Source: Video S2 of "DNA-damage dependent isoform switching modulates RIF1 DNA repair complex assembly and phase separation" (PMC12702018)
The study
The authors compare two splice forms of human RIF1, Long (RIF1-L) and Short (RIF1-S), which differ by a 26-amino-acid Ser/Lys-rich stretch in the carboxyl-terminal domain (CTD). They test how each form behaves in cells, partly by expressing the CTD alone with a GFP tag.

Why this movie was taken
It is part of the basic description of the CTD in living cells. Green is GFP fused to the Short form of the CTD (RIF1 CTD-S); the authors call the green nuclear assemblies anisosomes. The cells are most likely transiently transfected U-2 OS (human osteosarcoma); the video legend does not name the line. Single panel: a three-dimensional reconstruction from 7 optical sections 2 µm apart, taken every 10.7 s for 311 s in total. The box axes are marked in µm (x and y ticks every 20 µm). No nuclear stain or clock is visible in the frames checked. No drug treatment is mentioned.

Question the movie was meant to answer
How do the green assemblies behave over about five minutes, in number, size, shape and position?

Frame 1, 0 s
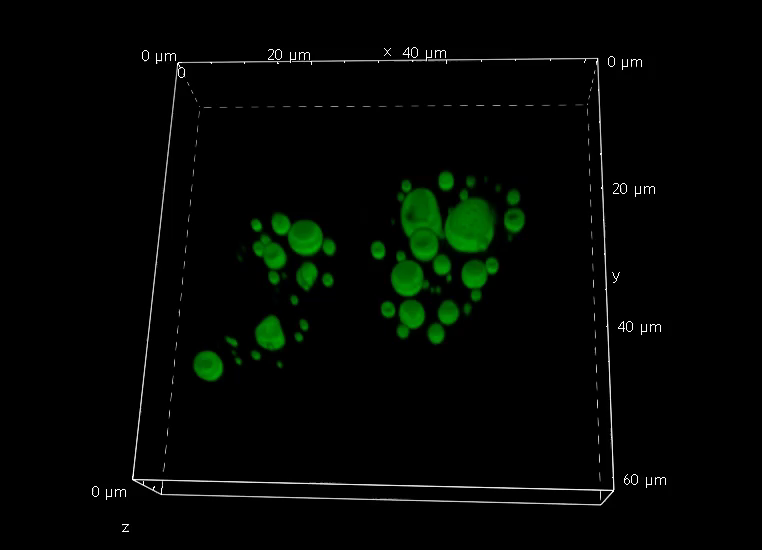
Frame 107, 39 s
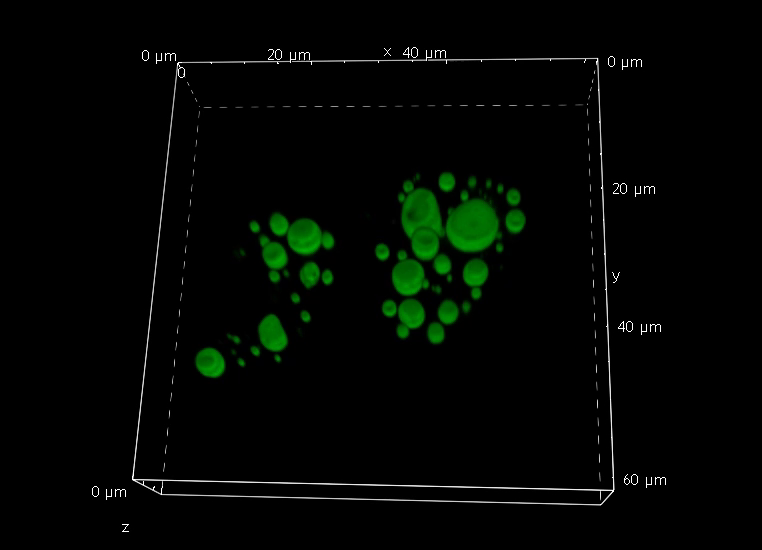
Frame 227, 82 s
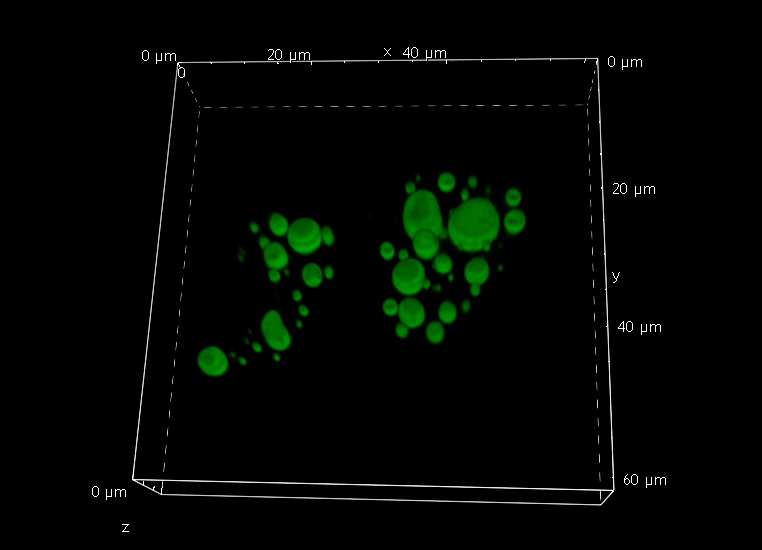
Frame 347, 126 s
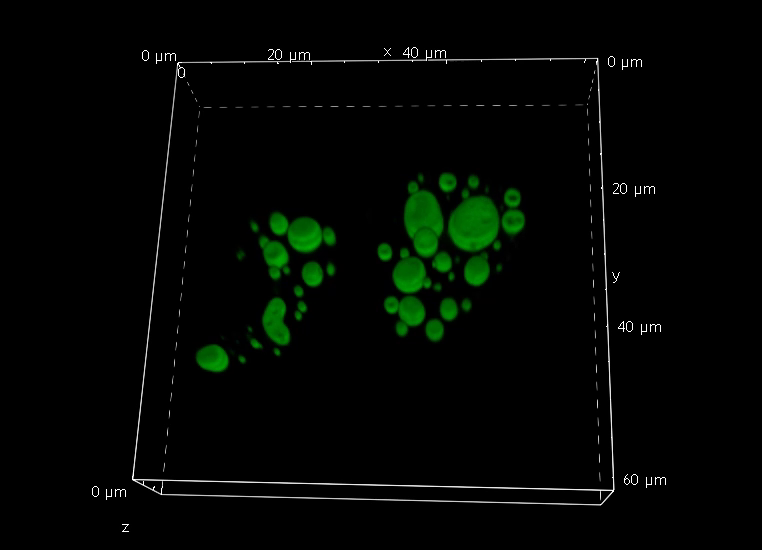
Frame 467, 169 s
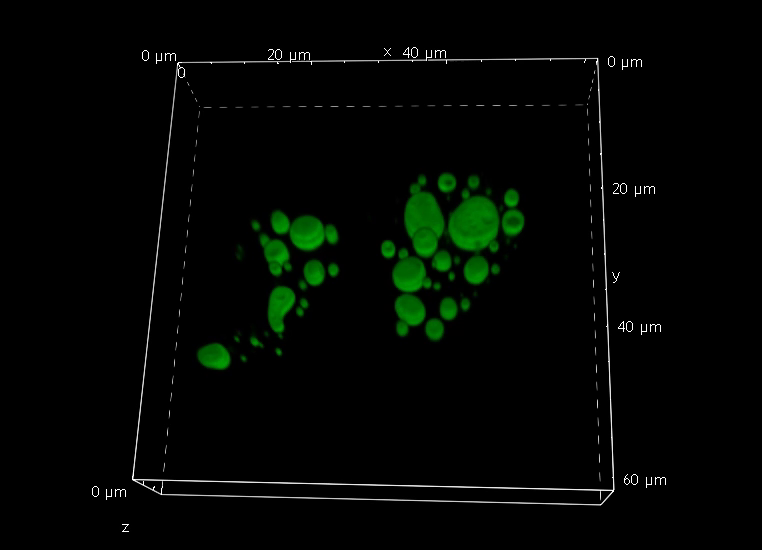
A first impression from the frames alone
One CTD-S droplet empties its dim core, shrinks, nucleates new pockets and rebuilds a single large core. Seen: the droplet has a dim pocket at 0 s and is evenly bright with a smaller outline by about 17 s. Small pockets return from about 50 s, two lie side by side by 126 s, and one wide core is present by about 150 s, with the droplet swelling. The core is then held for over 100 s. Inference: a GFP-poor phase forms inside the shell, coalesces and is sometimes released, so the shell-and-core state is a recurring cycle and not a fixed structure. The background does not predict periodic loss and re-formation. Light-driven heating or oxidation could also drive it.

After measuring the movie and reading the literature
Hollow RIF1 droplets close, then hollow out again
A hollow protein droplet in the cell nucleus suddenly loses its dim centre, becomes a smaller solid ball, then grows several small pockets and ends with one large centre again; the source paper already states this as "spontaneous cycles of closure and reopening".

The GFP-tagged short form of the RIF1 C-terminal domain makes hollow droplets in the nucleus. The first reader saw one droplet empty, shrink and hollow out again. That is real. The movie holds 30 volumes, each shown about 30 times. Between volumes 1 and 2 the droplet's core/ring brightness jumps from 0.47 to 0.89 and its outline shrinks from 401 to 342 pixels. Pockets return by about 54 s, two lie side by side near 120 s, and one wide core is present from about 150 s. The droplet then gains area and GFP signal, and finally fuses with its large neighbour.

Coarse optical sections could mislead, and the size change alone sits only at the edge of ordinary variation. Yet the other droplets did not shift: the median change over 14 was -0.003. Four of the 14 show such a jump with shrinkage, at different times; one very small droplet jumped without shrinking. The single-plane movies are the better check. In S4, 10 of 14 unbleached short-form droplets abruptly become smaller solid balls and 2 do so twice; in S5, 3 of 21 long-form droplets do so once. In S3, a long-form mutant at 1.1 s, three bodies close and many pockets then merge; one nested body has an open gap in its shell just before closing.

The cause is untested. I infer that a dilute core opens through the shell and new pockets nucleate and coalesce. Against this, measured shrinkage exceeds what the visible core predicts, and no gap is resolved in the target or in S4 and S5. Neither in-plane nor rendered signal gives total protein, so conservation is not shown. All 15 counted unbleached closures in S4 and S5 follow the bleach pulse, though S2 has no pulse described and one S4 droplet was solid before it. Light remains a possible trigger. 'Recurring' holds for 2 of 14 S4 droplets; 'periodic' is not shown.

The source paper already says, of this same video, that the droplets undergo 'spontaneous cycles of closure and reopening', and its Figure 7 follows solid-ball to donut recovery after bleaching. Vacuole growth-and-popping cycles are known in DNA droplets, and pocket nucleation in RNA condensates. What remains is measurement, the several-pocket route, and a possible short/long difference resting on one cell each. The finding is true but reported in outline, so it scores low.

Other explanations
1) Core moving between optical sections or z-drift, about 5%. For: 2 µm steps, shaded rendering, marginal area change in S2. Against: 14-droplet median unchanged, and single-plane movies show brighter, smaller balls and pockets. 2) Core fluid absorbed or mixed into the shell without opening, about 25%. For: no pore seen in small droplets; volume loss does not match the core. Against: abrupt filling in 1-2 frames of 1.1 s, and the gap in 1 nested S3 body. 3) Fusion with a small droplet causes closure, about 5%: no partner seen at the target's closure. 4) Imaging light or the bleach pulse as trigger is compatible with 1 or 2 above and untested (about 35%). For: all 15 counted unbleached closures in S4 and S5 follow the bleach (volume about 5), and both bleached droplets close again. Against as a sole cause: S2 has no bleach described, and 1 S4 droplet was solid at the first frame and was already hollowing before the pulse. The pre-bleach window is short (about 5 of 42 volumes; by hand about 1-2 closures expected), so zero before it decides nothing.

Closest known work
Nearest: PMC12702018 (source, opened): same movie, states the closure/reopening cycles; what is left is only measurement and the several-pocket route. Nearest outside: PMC10275875 (opened): DNA droplets cut by restriction enzymes show cycles of vacuole growth, popping and droplet swelling; in vitro, enzyme-driven, tens of minutes. PMC9908939 (opened passages): dilute pockets nucleate in condensates after a fast composition or temperature change and merge; in vitro and imposed. PMC12688062 (opened passages): RNA-free TDP-43 shells in yeast with Hsp70 cores, fusion and maturation; no closing cycle in the passages read. PMC11465050 (opened passages): light-induced hollow nuclear poly-PR condensates; no cycle in the passages read. Not opened: Schmidt & Rohatgi 2016 and Yu 2021, seen only as citations in a check.

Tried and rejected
First tracking run failed because hole filling took in the drawn box; discarded. Global focus shift: rejected. Volume budget from dim-core radius: did not match, observed loss larger than predicted. Ejected material seeding satellites: small puncta seen near two collapsed S3 droplets, but local mean signal did not rise, not claimed. Coupled closure of two S3 neighbours (frames 14-15): one pair, not claimed. Protein conservation: earlier wording withdrawn, since in-plane or rendered signal is not total GFP. Periodic cycle: not supported.

